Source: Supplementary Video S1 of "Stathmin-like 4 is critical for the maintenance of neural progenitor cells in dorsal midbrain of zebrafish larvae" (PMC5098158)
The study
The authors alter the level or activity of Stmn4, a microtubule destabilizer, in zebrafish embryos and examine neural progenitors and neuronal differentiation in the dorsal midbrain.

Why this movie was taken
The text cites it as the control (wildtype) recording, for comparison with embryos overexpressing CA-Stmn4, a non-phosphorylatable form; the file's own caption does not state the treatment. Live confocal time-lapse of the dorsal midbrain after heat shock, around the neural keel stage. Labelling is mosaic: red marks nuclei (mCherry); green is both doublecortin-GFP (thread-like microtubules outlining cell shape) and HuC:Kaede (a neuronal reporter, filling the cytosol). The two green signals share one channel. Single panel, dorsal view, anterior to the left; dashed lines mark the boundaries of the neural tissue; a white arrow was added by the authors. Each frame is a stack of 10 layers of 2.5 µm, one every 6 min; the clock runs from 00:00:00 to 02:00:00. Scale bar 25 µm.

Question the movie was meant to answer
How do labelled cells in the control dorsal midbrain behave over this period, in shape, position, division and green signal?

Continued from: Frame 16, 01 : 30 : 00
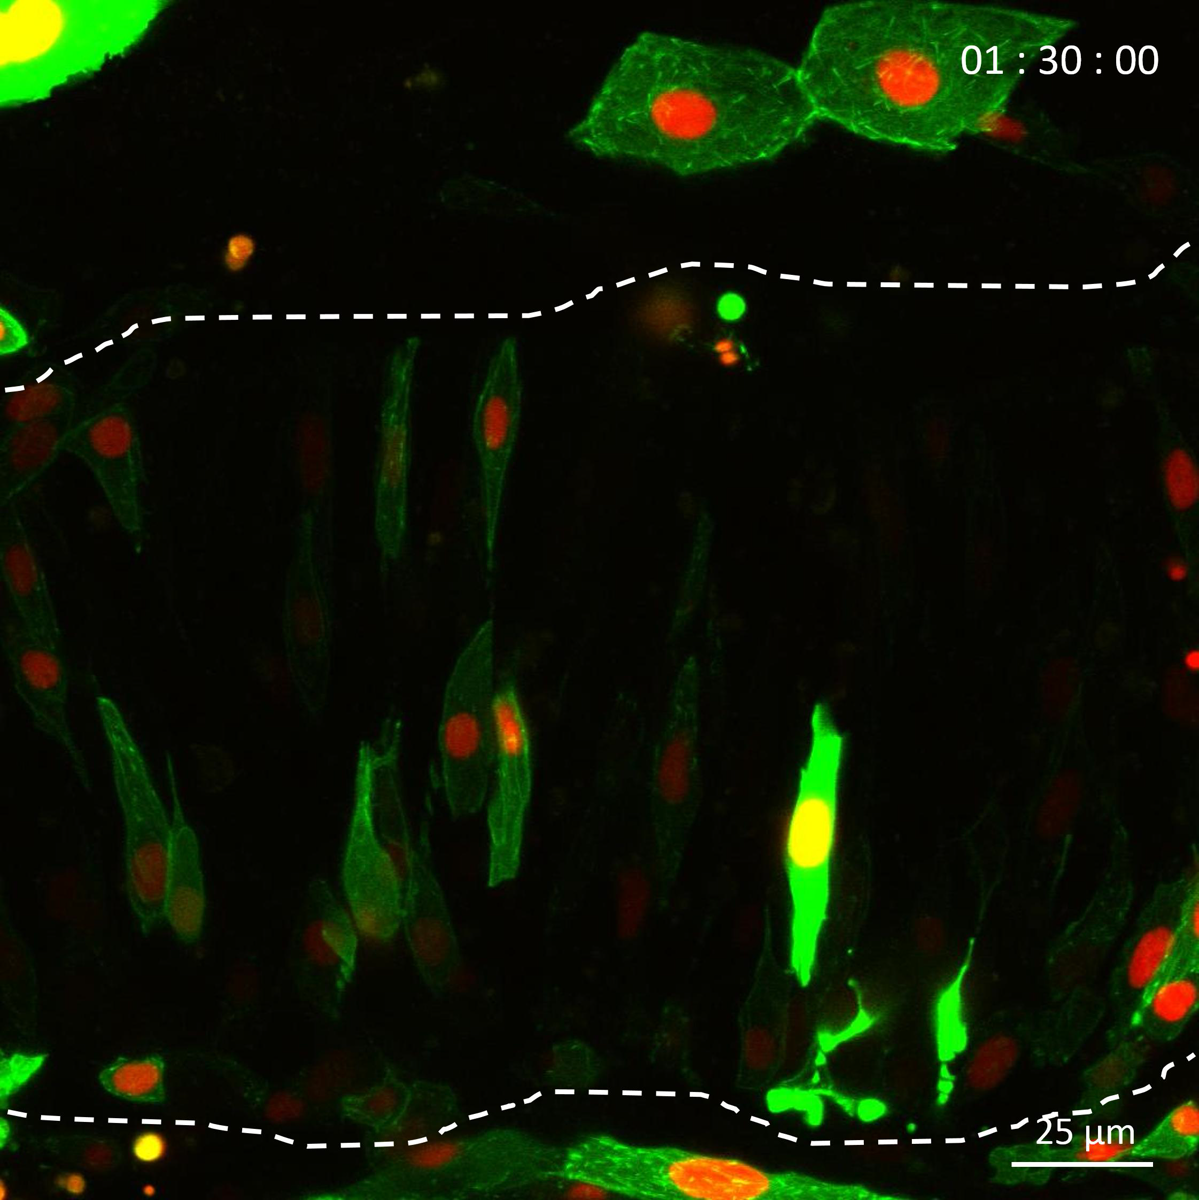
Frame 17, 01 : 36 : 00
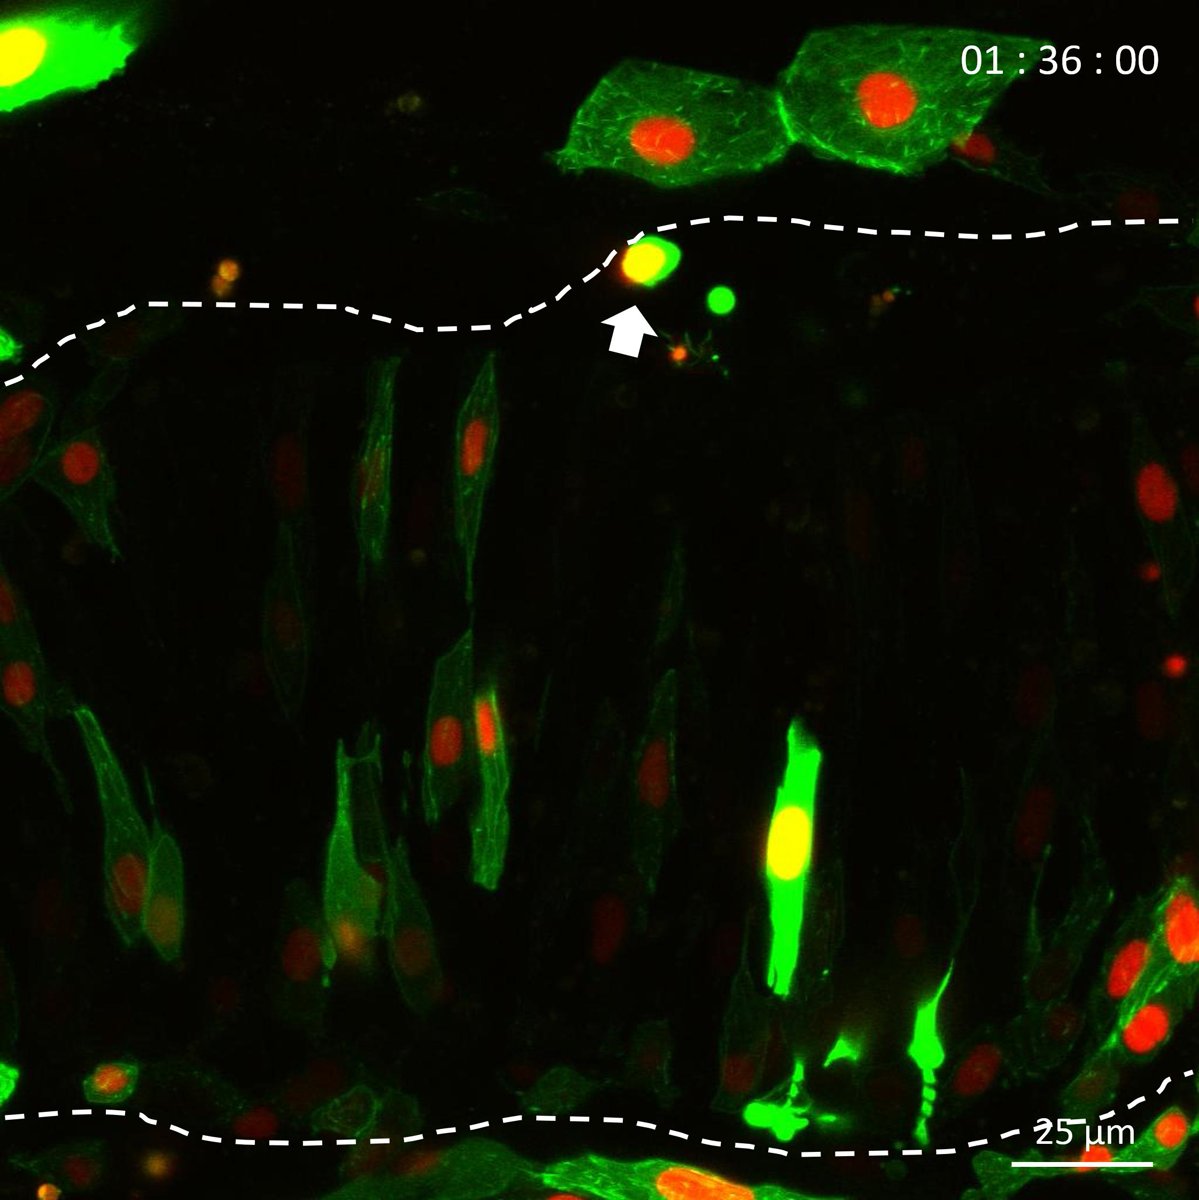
A strongly filled cell is in focus again at the opposite basal margin: a compact, rounded body about 10 µm long with a smooth mCherry nucleus. If it is the cell arrowed at 01:24, that cell is intact and the haze was its nucleus lying outside the imaged depth. It now sits about 14 µm closer to the flat cells outside the tissue than the haze did 6 min earlier, however, so it moved quickly for a settled cell, or a different cell has come into view. A sphere and small fragments persist apart from it, so they may be shed pieces or the remains of another cell. Its basal position suits an early HuC:Kaede neuron, but its rounding could also signal stress or detachment.

The previously arrowed cell loses most of its visible curved process, leaving a small triangular piece separate from an endfoot that compacts from about 21 to 14 µm. This fits retraction, fragmentation or loss from the stack, and weakens my case for healthy remodelling. Its triangular neighbour stretches at both ends: the midline process lengthens, while the beaded chain grows from about 8 to 12 µm.

The midline sisters' nuclei come to about 53 µm apart, probably because the tissue narrows on the far sister's side. No division or reporter onset is clear.

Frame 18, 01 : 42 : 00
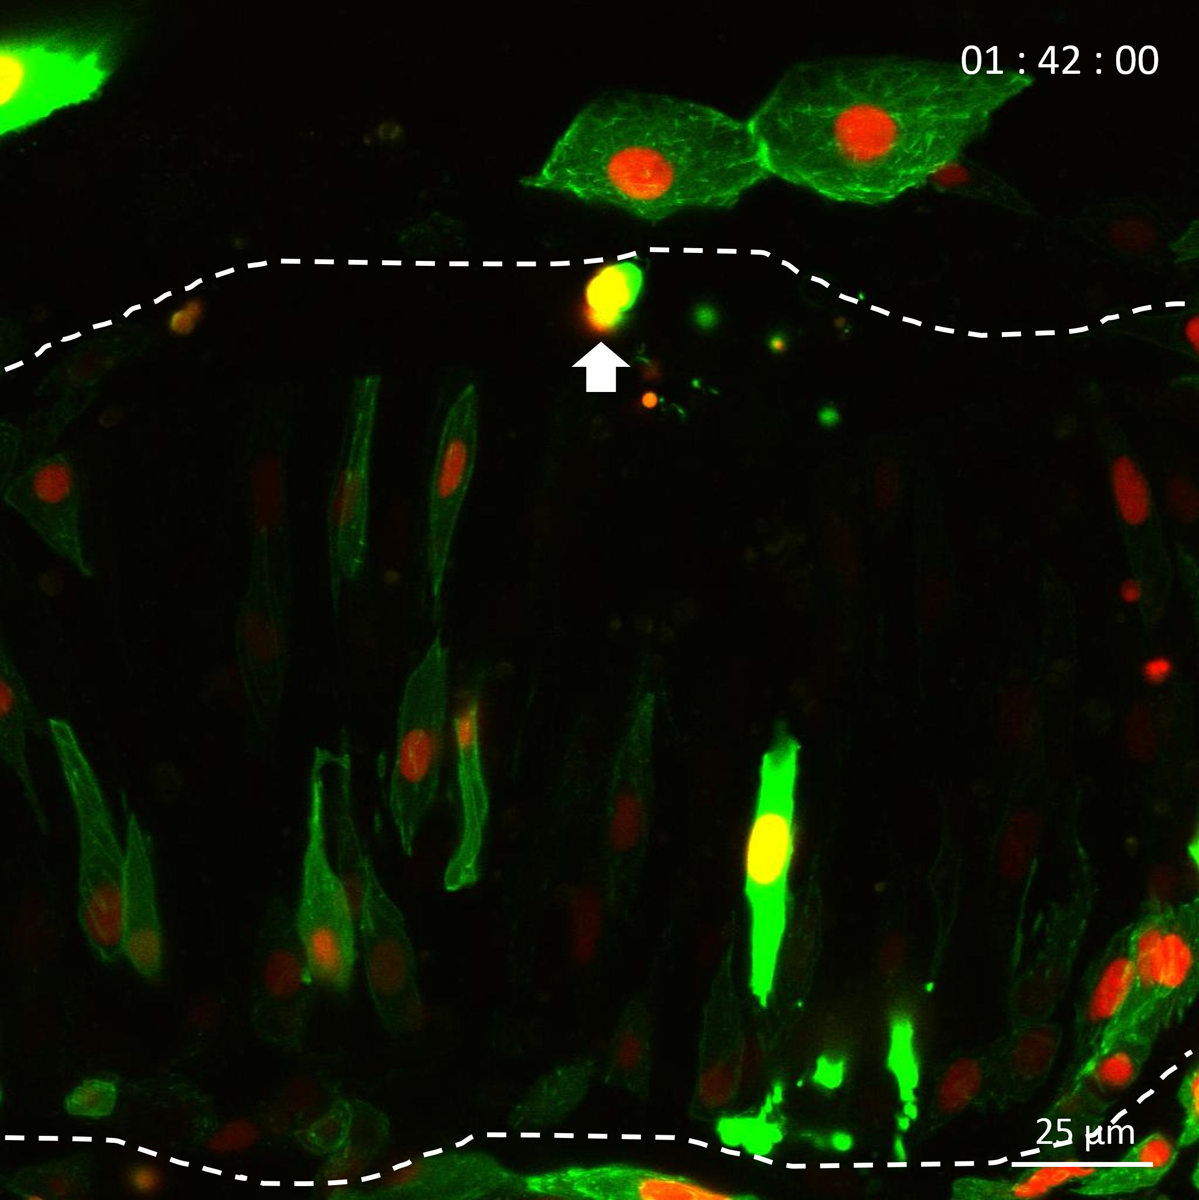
The half of the keel beside the arrowed basal cell becomes slightly narrower. Cells outside that margin and the arrowed cell itself shift about 6 µm toward the midline, the far sister about 4 µm and the near sister about 2 µm, which brings the sisters' nuclei to about 51 µm apart. The opposite margin does not answer with an inward movement: marginal nuclei there shift about 2 to 3 µm the same way, away from the midline. A shared shift with local compression or tilt therefore fits better than convergence of both sides.

The triangular neighbour loses the bright part of its midline process: its body ends bluntly, with one isolated bead farther along, while the basal beads become less regular. Rapid retraction is possible, but beading at both ends now favours fragmentation, so my remodelling interpretation is weakened; loss from the imaged depth remains an alternative. The previously arrowed cell's central piece also compacts, and a new rounded piece lies near its endfoot.

At the opposite margin, the arrowed cell becomes lumpier around its mCherry nucleus, and more small bodies appear nearby. Apoptosis is plausible, though unproven. The filled cell stays about 48 µm long, its forked tip now narrowed to a point. No division or reporter onset is clear.

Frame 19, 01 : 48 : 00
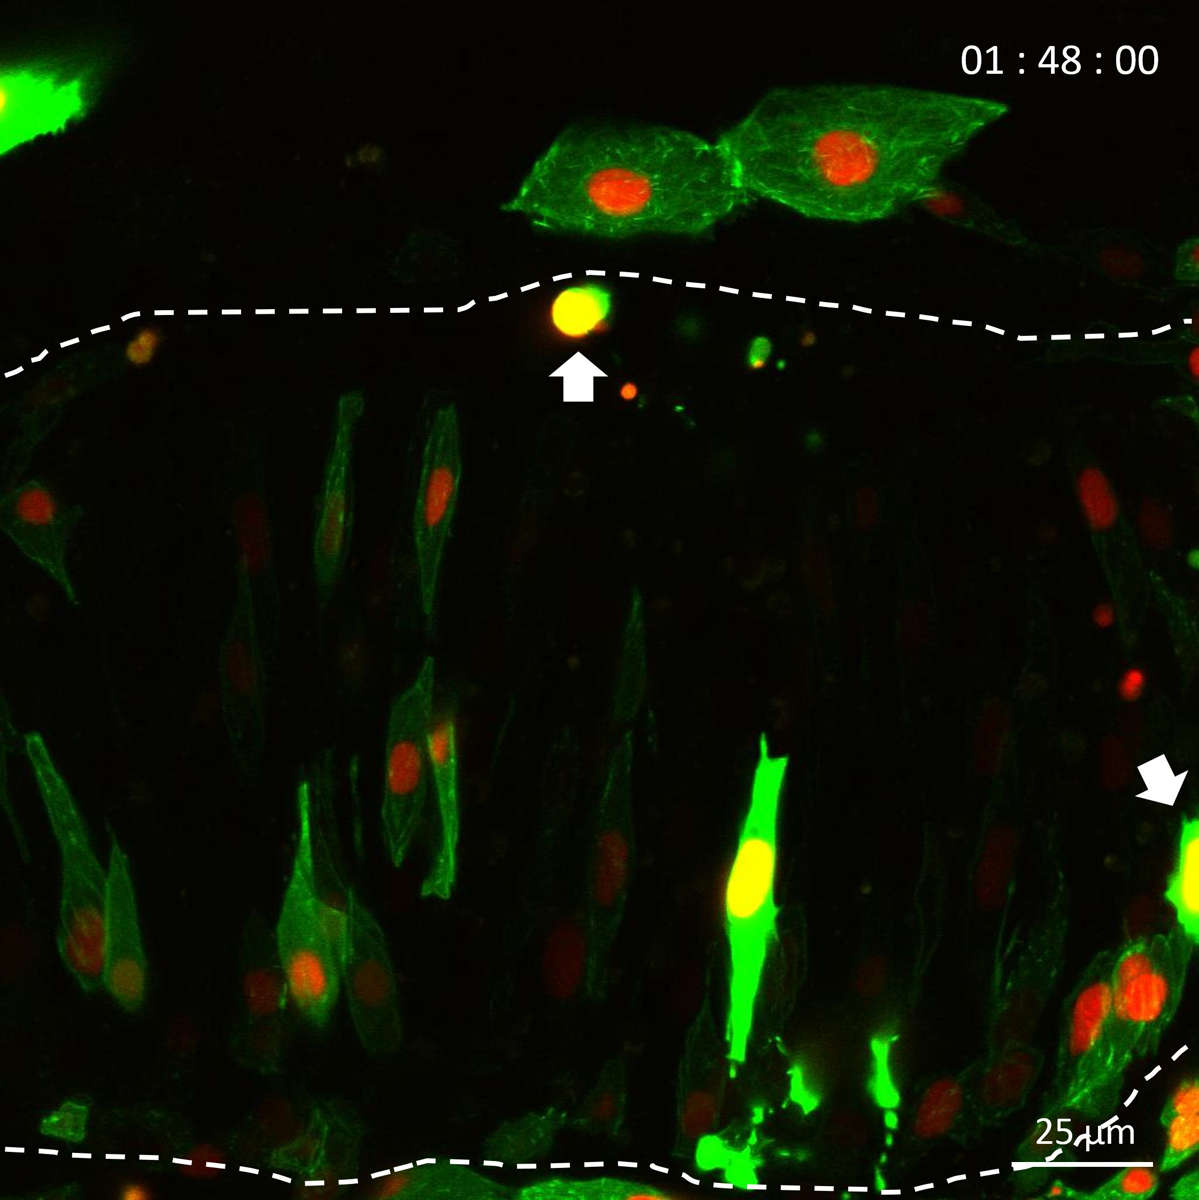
The filled cell is stretching along the apicobasal axis. Its visible length grows from about 48 to 60 µm, by roughly 7 µm basally and 4 to 6 µm toward the midline relative to its nucleus, while a fine filament replaces the blurred midline end. Microtubule-supported elongation fits, although lengthening at both ends with a sharper midline tip also suits a cell tilting into the imaged depth. Its narrowed basal tip now lies close to the marginal lobes, which reopens the possibility that some are its endfoot.

At the opposite margin, the arrowed cell rounds into a smooth sphere around its mCherry nucleus, with cytosol pushed to one side and small bodies persisting nearby. This favours apoptosis over a healthy early neuron, still without proof. It also slides about 3 µm toward the head relative to the far sister. A newly arrowed, spiky filled cell was already just visible at the edge and enters by sideways drift, so it is not reporter onset.

The triangular neighbour narrows and its basal beads form a longer chain, leaving thinning or fragmentation open. Both margins again shift in the same direction, so convergence is not evident; the sisters' nuclei stay about 49 µm apart. No division is clear.

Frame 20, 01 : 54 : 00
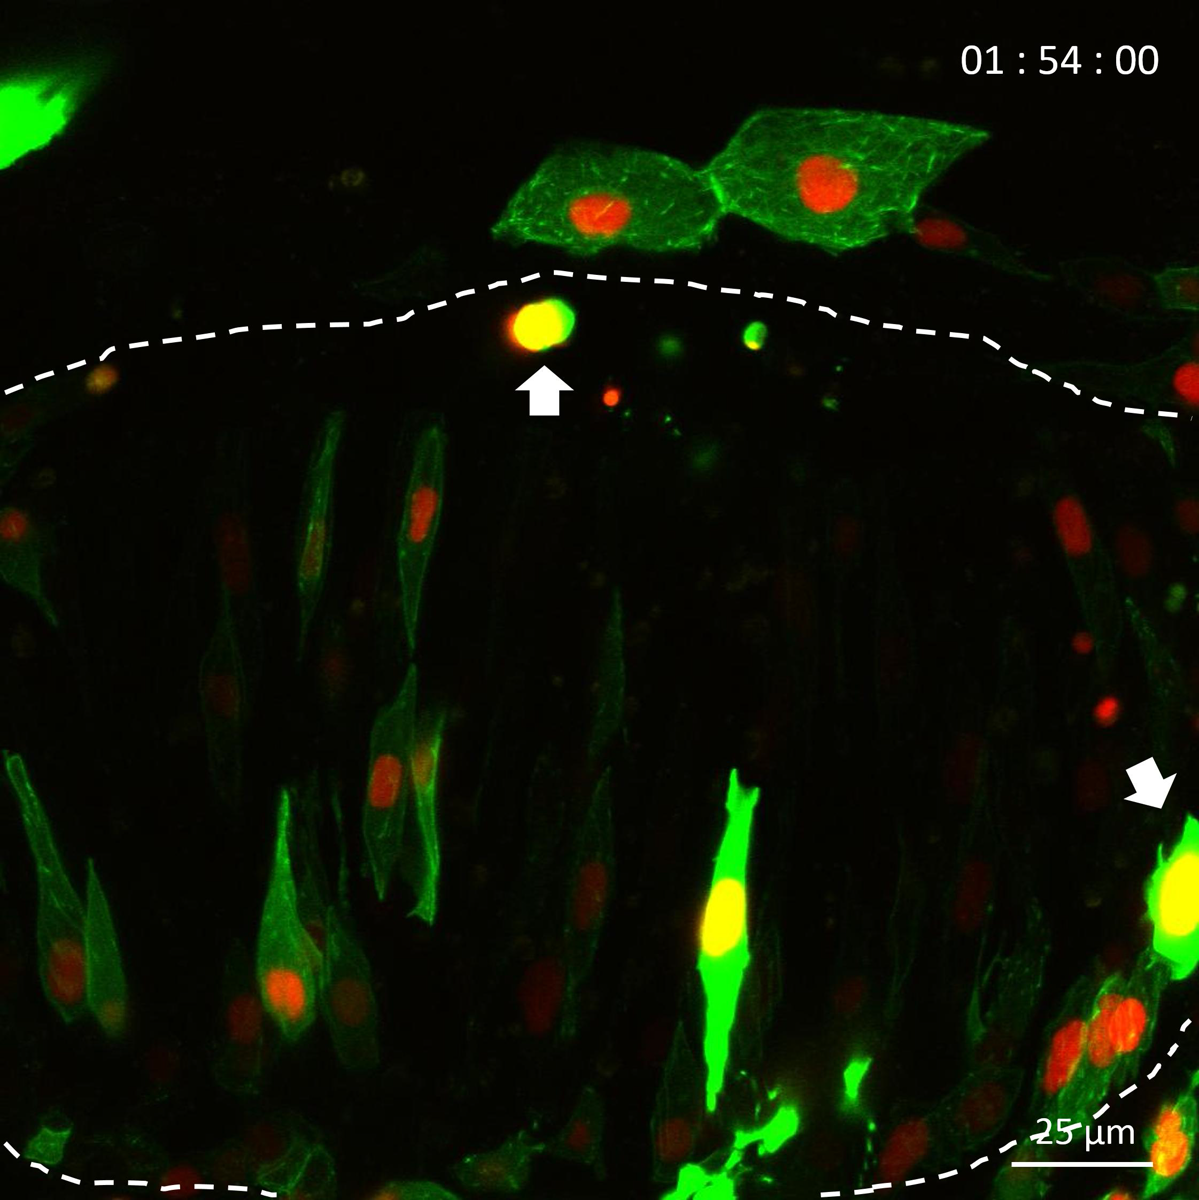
The filled cell holds its stretched, apicobasally aligned shape, about 60 µm long. It moves about 7 µm basally, but the dim nucleus closest to it moves by the same amount and both cell ends follow, so this is a regional shift, not nuclear migration, and elongation has paused. Its midline end replaces one filament with two short prongs, indicating an active edge, probably actin-driven.

The marginal lobes now form a nearly continuous branched band near its basal tip. This weakens fragmentation for those lobes, but their owner is still unresolved. The triangular neighbour instead shortens at its basal end, from about 12 to 9 µm, leaving only faint beads, so fragmentation or loss from the stack gains weight.

At the opposite margin, the arrowed cell stays rounded with its cytosol displaced to one side, and a nearby small body shows a similar crescent; dying cells remain the best reading. The arrowed cell has slid about 10 µm toward the head since 01:36 relative to the far sister, while the flat cells outside kept pace with her. It is therefore not anchored like its neighbours, as a detached, rounded cell would be, though active crawling is possible. The edge cell drifts farther into view, with a smooth oval nucleus and short projections that suggest it is intact.

The sisters' nuclei remain about 48 µm apart amid a shared tissue shift. No division or HuC:Kaede onset is clear.

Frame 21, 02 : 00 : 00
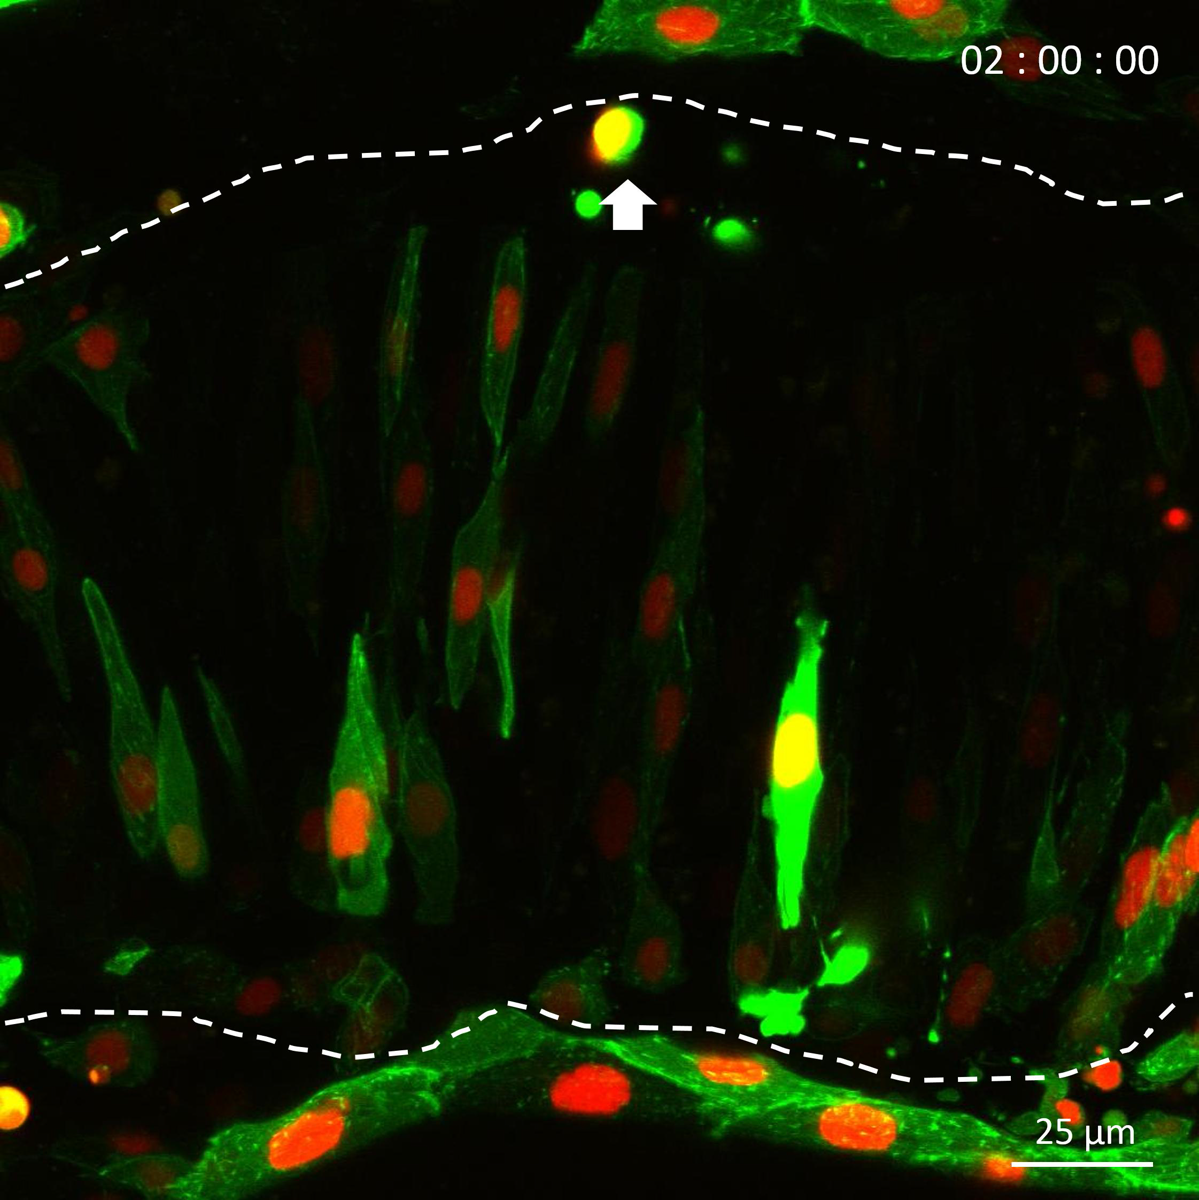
The triangular filled neighbour has probably fragmented or left the imaged depth: its body is gone, leaving a beaded line about 22 µm long that runs to the margin. Beading with no remaining body favours breakdown, but depth clearly changed. Several faint progenitors newly appear, and a large progenitor near the same margin comes fully into focus with a bright oval nucleus. The broad midline cell's nucleus fades to a haze beside a thin strip of cytosol, so most of that cell now lies outside the stack.

The marginal band separates into a compact lobed mass and a teardrop piece with a fine filament. That filament ends a few micrometres from the filled cell's basal tip, so these pieces could be its endfoot, but no continuous link is visible. The filled cell remains about 55 to 60 µm long; its midline end dims and frays, perhaps by tilting out of the stack, while its basal tip blunts.

At the opposite margin, the arrowed cell stays round with displaced cytosol, and a smooth body without a visible nucleus appears nearby. This fits apoptosis, although the arrowed cell's own nucleus is still single and smooth.

The sisters remain elongated, their nuclei about 50 µm apart. Flat, microtubule-rich cells outside the tissue enter with a large field shift. No division or HuC:Kaede onset is clear.

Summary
The dorsal midbrain keel holds unsynchronized progenitors stretched between midline and basal margin, probably supported by microtubules that doublecortin-GFP outlines as fine threads. Two divisions finish early. At 00:00 two midline sisters are joined by a microtubule bridge, which thins and is no longer continuous by 00:18. A second pair near one margin is in telophase at 00:00, has smooth nuclei by 00:12 and separates from about 14 to 31 µm by 00:30. The midline sisters re-elongate in opposite directions, their nuclei going from about 22 to 41 µm apart by 00:18 and 58 µm at 01:12, then settling near 50 µm by 02:00. That late shortening partly follows shared tissue movement. The broad midline cell remodels its marginal end without dividing; its late slimming mostly reflects loss from the imaged depth. One intensely filled cell stays aligned apicobasally. It looks shorter at 00:42 and about 55 to 60 µm long from 01:48, partly because imaging depth shifts. Other filled cells or pieces at both basal margins become lobed, beaded or rounded from 00:36 onward. Some may be dying, and the owners of several pieces remain unresolved.

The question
The movie answers it partly. Most control progenitors keep slender shapes and transverse alignment, as 00:00, 01:18 and 02:00 show. Division is clear in two pairs, one at the midline and one near a margin, both caught at its end; I saw no metaphase and no new mitosis later. Filled cells are few: one stays elongated inside the keel, while the arrowed ones lie basally (01:18, 01:36) or enter at the edge of the view (01:48). Basal position suits early HuC:Kaede neurons, but the shared channel cannot prove identity, and no cell clearly switched the reporter on. Depth shifts and drift limit claims about migration and disappearance. The companion recording has more filled, arrowed cells and far more rounded debris, but one movie of each cannot give rates.

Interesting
First, the sisters' slender processes still meet, or nearly meet, at 02:00 although their nuclei lie about 50 µm apart. In zebrafish keels Pard3 gathers where such sisters separate and marks their future apical ends [PMC2791883], so a contact inherited from the bridge could help align the lumen. I am moderately confident of proximity and less sure of attachment. A membrane marker with Pard3 or ZO-1, plus laser cutting of the contact, would test it.

Second, a strongly filled basal cell is round with displaced cytosol (01:48 to 02:00) and slides about 10 µm toward the head between 01:36 and 01:54, past neighbours that move together; another filled cell leaves only a beaded line by 02:00. This could be apoptosis with detachment, perhaps from high expression, heat shock or light, or early neuronal remodelling and movement seen at a changing depth. The rounded cell keeps a smooth nucleus and the authors' arrow; in the companion recording, arrows mark whole filled cells and arrowheads mark debris. My confidence in death is therefore low to moderate. A caspase reporter, deeper stacks and controls without heat shock or with less light would separate these.

Third, the marginal division occurs well away from the midline, where most keel divisions are known to happen [PMC2791883]. I am confident of the telophase and unsure whether this progenitor differs from those dividing at the midline. Apical-protein and neuronal reporters in separate channels, with the daughters followed for several hours, would test whether it sets up a misplaced apical surface or an early neurogenic lineage.

